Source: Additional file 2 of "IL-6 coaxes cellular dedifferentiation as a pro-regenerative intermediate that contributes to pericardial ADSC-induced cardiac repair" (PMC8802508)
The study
The authors isolate adipose-derived stromal cells (ADSC) from the pericardial fat of mice after myocardial infarction, sort them by whether they have expressed the injury-responsive gene WT1, and compare the two groups in culture and after injection into infarcted mouse hearts.

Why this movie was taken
It is part of the basic characterisation of the WT1-lineage cells in culture. The mice carry a tamoxifen-inducible WT1-Cre and a ROSA26 eGFP reporter, so cells that switched on WT1 are permanently labelled with eGFP (green). Fat was taken 14 days after infarction; eGFP-positive cells were sorted by FACS, and first-passage cells were grown for about 10 days in DMEM with 8% serum. Nothing was injected or added in this dish as far as stated. Single panel, one field of view. The yellow-orange colour is not explained. Frame interval, duration and scale are not given, and no clock or scale bar is visible.

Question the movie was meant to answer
Do these cells, left alone in culture, show any activity or movement, and if so where in the field and with what pattern over time?

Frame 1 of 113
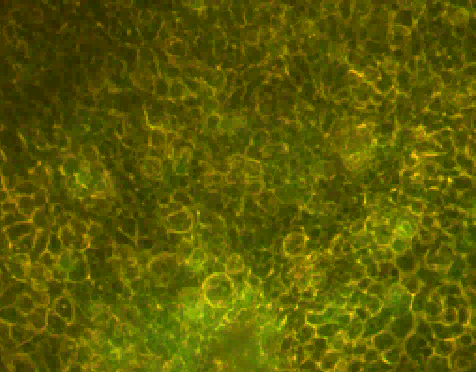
These stromal cells come from the pericardial fat of an infarcted mouse heart, and each was sorted because it, or a cell it descends from, once expressed WT1. WT1 is a transcription factor of the embryonic epicardium and mesothelium that injury can switch back on. Cre recombination makes the eGFP label permanent, so it marks ancestry, not present WT1 activity. In other work, adipose stromal cells adhere, divide and crawl in serum, and can take on fibroblast, adipocyte, smooth-muscle-like or occasionally beating cardiomyocyte-like characters. The dish asks whether these cells move without added stimulus: slow crawling, brief twitches or rhythmic contraction would each point to different machinery.

After about ten days the cells have apparently grown into a crowded, nearly continuous layer. In places they pack into a cobblestone mesh of bright borders around darker interiors, while elsewhere the texture is finer and less ordered. Several rounded profiles with bright rims sit among them, perhaps rounded cells or large vesicles. eGFP is uneven, with a broad hazy patch around the largest ring and smaller bright spots elsewhere, probably reflecting differences in expression or cells piled above focus. The unexplained second signal cannot identify a cell type, and one still frame cannot show whether anything is contracting.

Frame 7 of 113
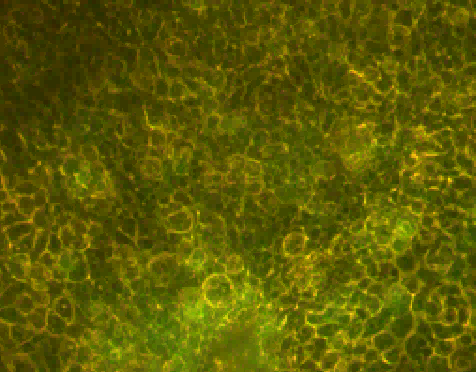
One small patch of this layer is already twitching. By frame 2 the largest ring, together with the small rounded profile touching it, is drawn a little way toward the eGFP-bright haze on the ring's far side. Both slip back over the next few frames, and at frame 7 the same pull comes again. The displacement is slight, at most about 2% of the ring's diameter, but it is out and back and confined to this neighbourhood. The cobblestone borders farther off, the outlying eGFP-bright cells and the rest of the sheet hold still, so a stage or focus shift cannot explain it.

A pull that develops within a frame, lets go more slowly and then repeats suggests contraction by cells in or under the eGFP-rich patch, probably through calcium-driven actomyosin. Which cell pulls is not visible; the ring may be contractile itself or simply dragged. In other work, mouse adipose stromal cells can become spontaneously beating cardiomyocyte-like cells without inducers [PMC7810870], but movement alone does not identify cardiac muscle. Two pulls are too few to establish a rhythm, and with no frame interval a rate cannot be given.

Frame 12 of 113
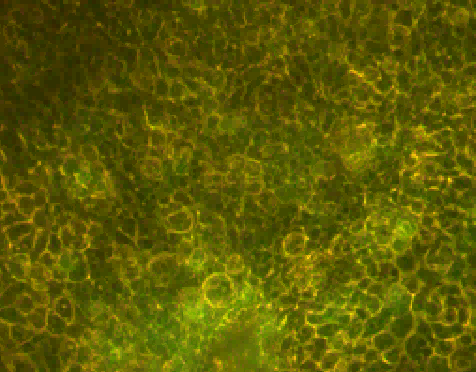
The twitching patch holds its second pull briefly and then relaxes. The largest ring and the small profile against it stay drawn toward the eGFP-bright haze through frame 9, then return most of the way by frames 11 and 12, so the pull lasts about three frames and fades over the next two or three. The distant cobblestone borders and the outlying eGFP-bright cells stay in register throughout.

This is the local out-and-back displacement expected of contraction followed by relaxation. In muscle-like cells the return would come as calcium is pumped out of the cytosol, crossbridges let go and the stretched neighbours recoil, though neither calcium nor force is reported here. The movement dies out close to the ring, so the force is either small or soon absorbed by adhesion to the dish and by neighbours that do not contract. Crawling would not bring the ring back to its starting place.

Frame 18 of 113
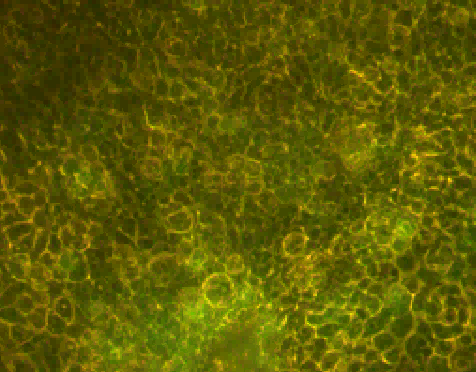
The patch around the largest ring twitches a third time, and a second place then begins to move. The ring and its small neighbour are drawn toward the eGFP-bright haze from frame 13, furthest at 15, and are nearly released by 17 and 18. This pull builds in steps and is somewhat weaker than the previous one, so the contraction repeats but is not identical each time.

At frame 18 the small cells between the hazy patch and the cobblestone region, well below the ring, shift slightly after staying still until now. They may form a separate contractile group, or they may only now be reached by pull or excitation from the first. The distant cobblestone cells and the outlying eGFP-bright cells remain still, which keeps the activity local and rules out movement of the whole dish. eGFP brightness in the patch would not be expected to pulse with the twitch, because it is a lineage label rather than a calcium reporter.

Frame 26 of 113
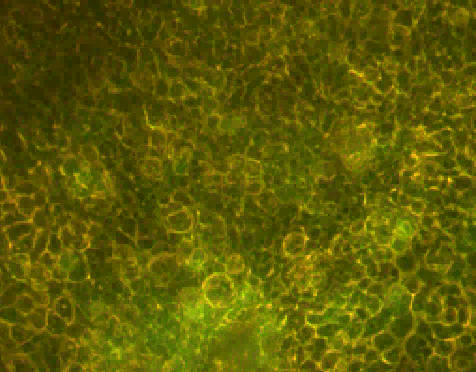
The two active places complete a twitch at nearly the same time. The cells between the hazy patch and the cobblestones started first, and are furthest displaced at frames 20 and 21; the largest ring and its small neighbour are drawn toward the haze at 21. Both places have largely let go by 23 and stay relaxed to frame 26.

Such near-coincidence suggests that the groups influence each other, either by current through gap junctions or by tugging on shared contacts, but one shared twitch could also be chance. In other work, beating cells grown from mouse subcutaneous fat contract in synchrony within a cluster, which was taken as electrical coupling [PMC7810870]. Here the second place moves much less than the ring, roughly a third as far. The cobblestone cells farther out and the outlying eGFP-bright cells do not take part. The ring returns close to its place each time, so it is attached to the layer rather than floating, and it serves as a marker of the local pull.

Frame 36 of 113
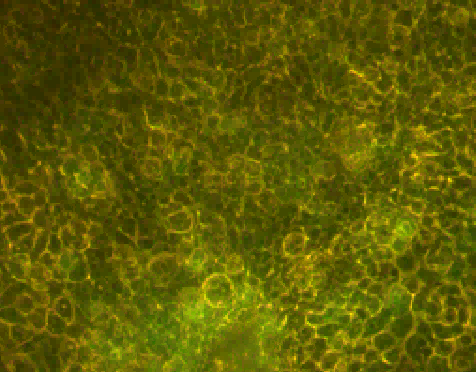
The patch around the largest ring twitches at frames 28 to 30, rests through 35 and twitches again at 36. Taken with the earlier pulls, this is now a rhythm: pulls repeat every six to eight frames, and the ring returns close to its resting place between them. A self-repeating contraction with a fairly steady interval points to a pacemaking mechanism in the cells, either membrane currents or cycling calcium stores, rather than random tugging.

Within a beat the neighbourhood shears. The ring and its small neighbour move toward the eGFP-bright haze while the cells just below the ring slide sideways, away from that haze. Neighbouring structures moving in different directions exclude a stage shift and make a focus change unlikely. The smaller second group near the cobblestones also moves, furthest at about frame 31, roughly two frames after the ring. That lag fits excitation or strain passing outward from the ring patch, but two separate pacemakers running slightly out of phase would look similar. The rest of the layer stays still.

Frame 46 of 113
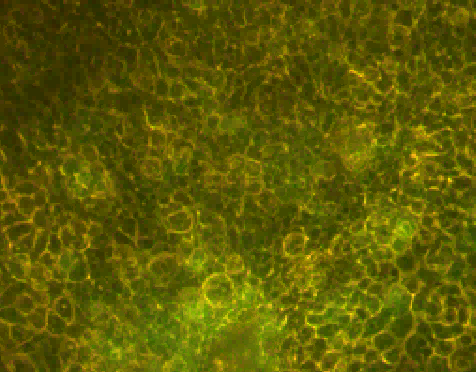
The local beat continues. The largest ring and its small neighbour finish one pull at frame 37, relax back by 39 to 42, are drawn toward the eGFP-bright haze again at 43 to 45 and start to let go at 46. The pull is about as strong as those before it and the interval remains seven or eight frames, so nothing yet suggests that the contractile cells are tiring.

The second group, between the haze and the cobblestones, follows again: it is furthest displaced at frames 38 and 39, just after the ring, and is moving again as the ring lets go at 46. The repeated order makes coupling between the two more likely than coincidence, with the ring patch probably leading. It cannot tell electrical spread from mechanical pull.

The outlying eGFP-bright cell on the far side of the cobblestone region shows neither movement nor a reversible change of shape. Bright eGFP therefore does not by itself mark a beating cell, as expected of a label that records WT1 history.

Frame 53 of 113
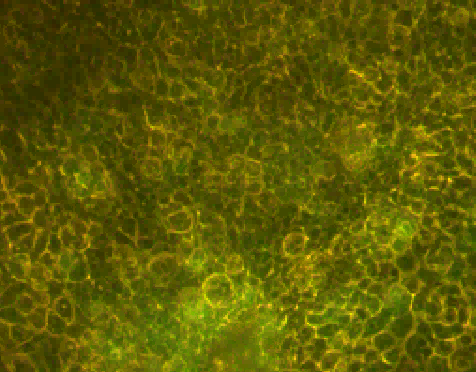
The patch around the largest ring rests from frames 47 to 50 and then beats again at 51 to 53, the eighth pull seen so far. The ring and its small neighbour are again drawn toward the eGFP-bright haze with undiminished displacement. The spacing, eight frames since the last beat, remains close to the average of a little over seven.

The second group near the cobblestones is furthest displaced at frame 47, after the ring's previous beat, lets go by 50 and starts to move again at 53, so it still lags the ring by about two frames. A constant delay over several beats suggests that the two groups are coupled, although the connecting cells cannot be picked out.

Most of the sheet remains passive: the cobblestone borders farther away and the outlying eGFP-bright cells do not move with the beat. Only a small minority of the WT1-lineage cells in this field is visibly contractile. Whether these are cardiomyocyte-like, smooth-muscle-like or myofibroblast-like cells cannot be settled from motion; regular, brief beats favour the first.

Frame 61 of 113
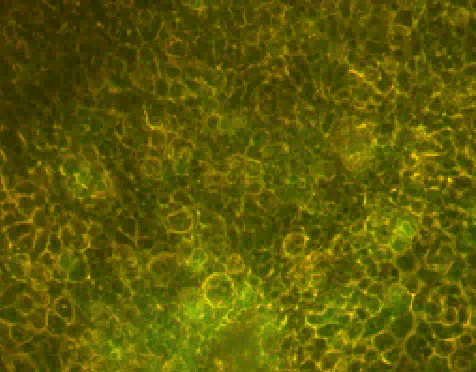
The patch around the largest ring releases its last pull at frames 54 and 55 and then fails to beat again. The next contraction was due at about frame 58 or 59, but the ring and its small neighbour only settle slowly toward rest through frame 61. The rhythm had been strong and even up to this point, so it stops abruptly rather than fading.

The second group, between the hazy patch and the cobblestones, carries on. It is displaced at frame 54, about two frames after the ring's beat, and moves again at 60 and 61 with no preceding movement of the ring. It therefore does not need to be pulled mechanically by the ring patch. It may have its own pacemaker, or it may still be excited electrically by cells in the first patch whose contraction is no longer visible.

In excitable cells a sudden pause can come from block of conduction or from a pacemaker that fires in bursts; neither can be tested here. The distant cobblestone cells remain still.

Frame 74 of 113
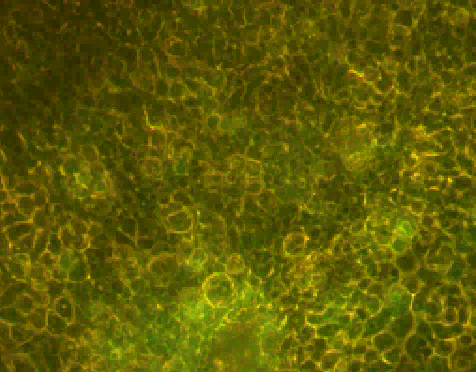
The patch around the largest ring stays quiet for the whole interval, missing about two beats at its former pace. The ring, its small neighbour and the borders below them make no out-and-back movement.

The second group, between the hazy patch and the cobblestones, contracts once more. Its cells shift at frame 67, hold until about 70 and then slip back over the next few frames. This pull is about as strong as its earlier ones and comes seven or eight frames after the last, so this group kept close to the shared tempo after the ring patch fell silent. That supports a source of rhythm of its own, or one shared with cells that pace it without visibly moving. It does not beat again by frame 74, although another would be only just falling due.

The cobblestone cells farther out keep their borders and contacts, and no cell crawls across them. Staggered stopping in two nearby groups argues against a lapse in the recording as the cause of the quiet.

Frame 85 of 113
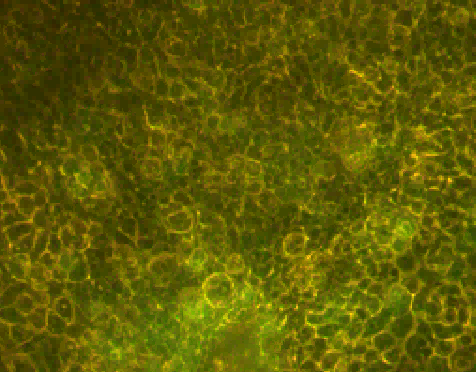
Both contractile groups are now at rest. The patch around the largest ring has not beaten since about frame 54, some four cycles at its former pace, and the group near the cobblestones makes no further pull after the one around frame 69. What motion remains near the ring is slow, slight settling with no rhythm.

The quiet is informative because beats were plain in the same cells earlier: a pull of the same size would be visible now. Contraction has therefore stopped or become much weaker, and has not simply gone unresolved. The cells keep their outlines and contacts, so there is no visible rounding up or detachment to suggest that they have been damaged. A pacemaker that fires in bursts, failed conduction into these cells, or exhaustion or stress under illumination could each end the beating, and these are guesses. The cobblestone borders outside the active zone stay in register, as they did while it beat.

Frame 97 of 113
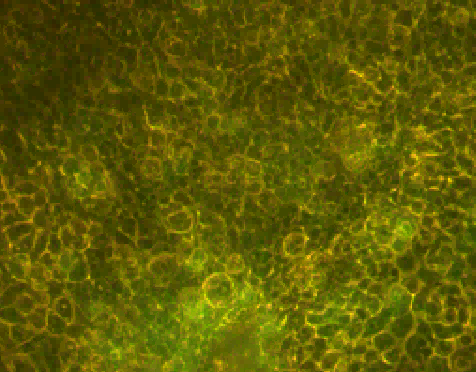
The two groups that beat earlier remain quiet. The largest ring and its small neighbour keep their resting place, and the cells between the hazy patch and the cobblestones hold theirs, with only slow changes too small to count as a pull. The ring patch has now missed five or six beats at its former pace and the second group about three.

A pause this long compared with the cycle is more than an irregular interval; the pacemaking itself, or its link to contraction, has probably shut down for now. Spontaneously active cells can alternate bursts with silence as calcium stores and membrane currents recover, so the stop need not be permanent.

Its length in seconds is unknown because no frame interval is given, and slow crawling cannot be ruled out on a longer scale. Over this record, however, cells keep the same neighbours, so the activity seen was local contraction in place and not migration.

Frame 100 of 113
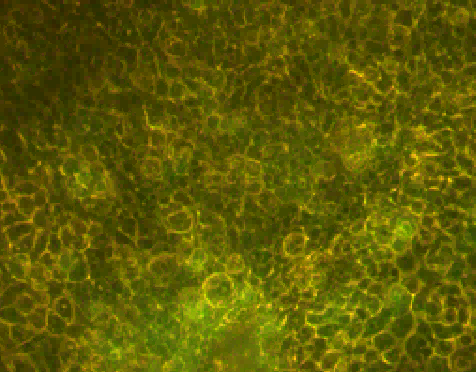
The layer does not visibly change over these three frames. The largest ring, the small rounded profile against it and the cells near the cobblestones that also beat earlier all hold their resting positions, as do the cobblestone junctions farther away.

Three frames are less than half of one earlier cycle, so on their own they could fall between beats; they matter only because they extend a silence already several cycles long. The resting ring shows no slow creep toward the eGFP-bright haze, the direction in which each beat drew it. The contractile cells are therefore not visibly building up a sustained contracture, though a steady tension already reached before these frames would not show. Neither eGFP nor the unexplained second signal reports force.

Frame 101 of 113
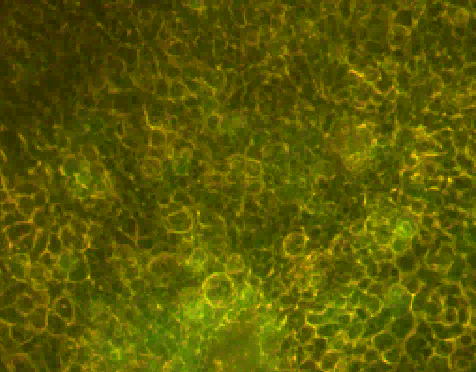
The layer stays at rest across this single frame step, including the patch around the largest ring that beat earlier. Sharpness and faint internal texture change across the whole field at once, while the borders, the ring and the eGFP-bright cells keep their positions. A beat does the opposite: it moves one neighbourhood and leaves the rest alone. This is therefore a refresh of the compressed video and not a response of the cells.

It is a useful check on the pause. Heavy compression can carry old detail forward and hide small movements, yet the freshly drawn ring lies almost exactly where it lay before. The cells had not drifted or remained contracted unseen. Isolated brief twitches during the pause are not excluded by one redrawn frame, although the earlier beats came through the same compression clearly.

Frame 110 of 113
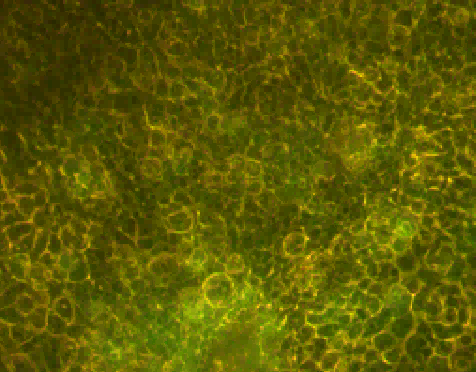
The layer is at rest, and the two groups that beat earlier stay silent after the video refresh. The largest ring, its small neighbour and the cells between the hazy patch and the cobblestones keep their positions through these frames, which would have contained at least one beat at the earlier pace. In the opening frames, beats were visible straight after an equally fresh picture, so the present stillness is probably a true pause and not detail lost to compression.

The eGFP-bright cell at the edge of the packed cobblestone cells also stays the same, in outline, in internal pattern and in brightness. It never joined the beat.

These cells have therefore shown that they can contract rhythmically without added stimulus and can also stop. The lineage label records only that they or their ancestors once expressed WT1; it does not say which of them carry the contractile apparatus or why it has gone quiet.

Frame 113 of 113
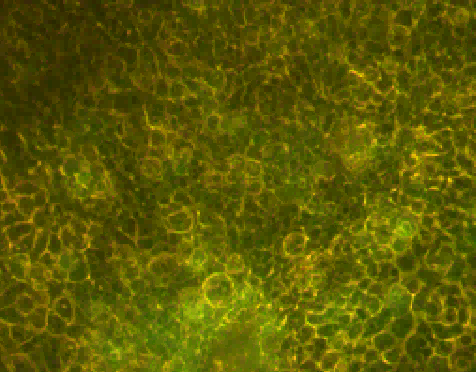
The record ends with the layer at rest. The largest ring, its small neighbour and the cells near the cobblestones hold their places, about eight missed cycles after the ring patch last beat and about six after the second group last moved.

Taken together, a small island in and beside the eGFP-rich patch beat eight times in the first half of the record, at intervals averaging a little over seven frames. A second group next to it joined from frame 18, mostly lagging the ring by about two frames, and gave two more pulls after the ring stopped. Both then fell silent, while the surrounding cobblestone sheet stayed passive and no cell migrated.

Spontaneous, regular, local contraction suits cardiomyocyte-like cells arising in this WT1-lineage culture, and smooth-muscle-like cells are a less likely alternative. Motion cannot decide between them. A calcium dye at a known frame rate, followed by staining the same patch for striated troponin T and connexin 43, would identify the cells and show how they are coupled.

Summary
These pericardial fat stromal cells, or their ancestors, once switched on WT1, and Cre recombination left a permanent eGFP label that records lineage, not calcium or force. The cells form a crowded, nearly continuous layer, packed as cobblestones in places, with rounded profiles among them. A small zone in and beside the eGFP-rich patch contracts spontaneously. The largest ring and the small profile touching it are drawn toward the eGFP-bright haze and released eight times, at about frames 2, 7, 15, 21, 28, 36, 44 and 52, by up to about 2% of the ring's diameter. Cells just below slide in a different direction. A second, weaker group between the haze and the cobblestones starts at frame 18, usually peaks about two frames after the ring, and pulls twice more (about 61 and 69) after the ring has stopped. Neither group beats again by frame 113. Elsewhere the layer stays still, and no cell visibly crawls, divides or detaches.

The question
Yes: left alone, some of these cells show local, rhythmic, contraction-like movement, with an average interval of just over seven frames, in a zone only a few ring diameters across. Movement is fast to develop, slower to relax, and stops in a staggered way, first around the ring and then in the second group. Stage or focus shift does not explain it, because distant borders stay fixed and neighbouring structures move in different directions. The pause is probably real: beats of the earlier size would have been detected later, and the ring was still at rest when the compressed picture was redrawn at frame 101. The rate in seconds is unknown because no frame interval is given. No migration is seen, though slow crawling needs a known, longer time scale. Pulls much weaker than these could be missed.

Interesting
The beating probably comes from cells that have become cardiomyocyte-like. In other work, mouse adipose stromal cells began beating at about two weeks without inducers, in synchronised clusters [PMC7810870], and WT1-positive rat pericardial fat cells contracted spontaneously in low-serum induction conditions [PMC6090634]. Here the movement is clear but the cell type is a guess; smooth-muscle-like cells remain possible. Troponin T and smooth-muscle myosin staining of the same patch would decide.

The second group usually lags the ring but outlasts it. It may have its own pacemaker, loosely coupled to the first, or be driven electrically by cells that no longer visibly contract. Calcium imaging of both groups, with a gap-junction blocker or a cut between them, would separate these. Why beating stops is unknown; repeating the recording in dim light would test light stress.

Rounded, bright-rimmed profiles persist throughout, and the largest lies in the beating zone. They could be lipid-filled cells, vacuoles, or rounded cells attached to the layer. Round cells precede beating cells in mouse fat cultures [PMC7810870], so the ring may be contractile, but it may equally be dragged. Perilipin, troponin and a viability dye would identify it.

Most cells, including outlying eGFP-bright ones, do not beat, so WT1 history alone does not predict contraction. The cobblestone packing may reflect mesothelial character or mere crowding. WT1 is also found in non-mesothelial fat progenitors [PMC8965737], so keratin 19 and ZO-1 staining would be needed.

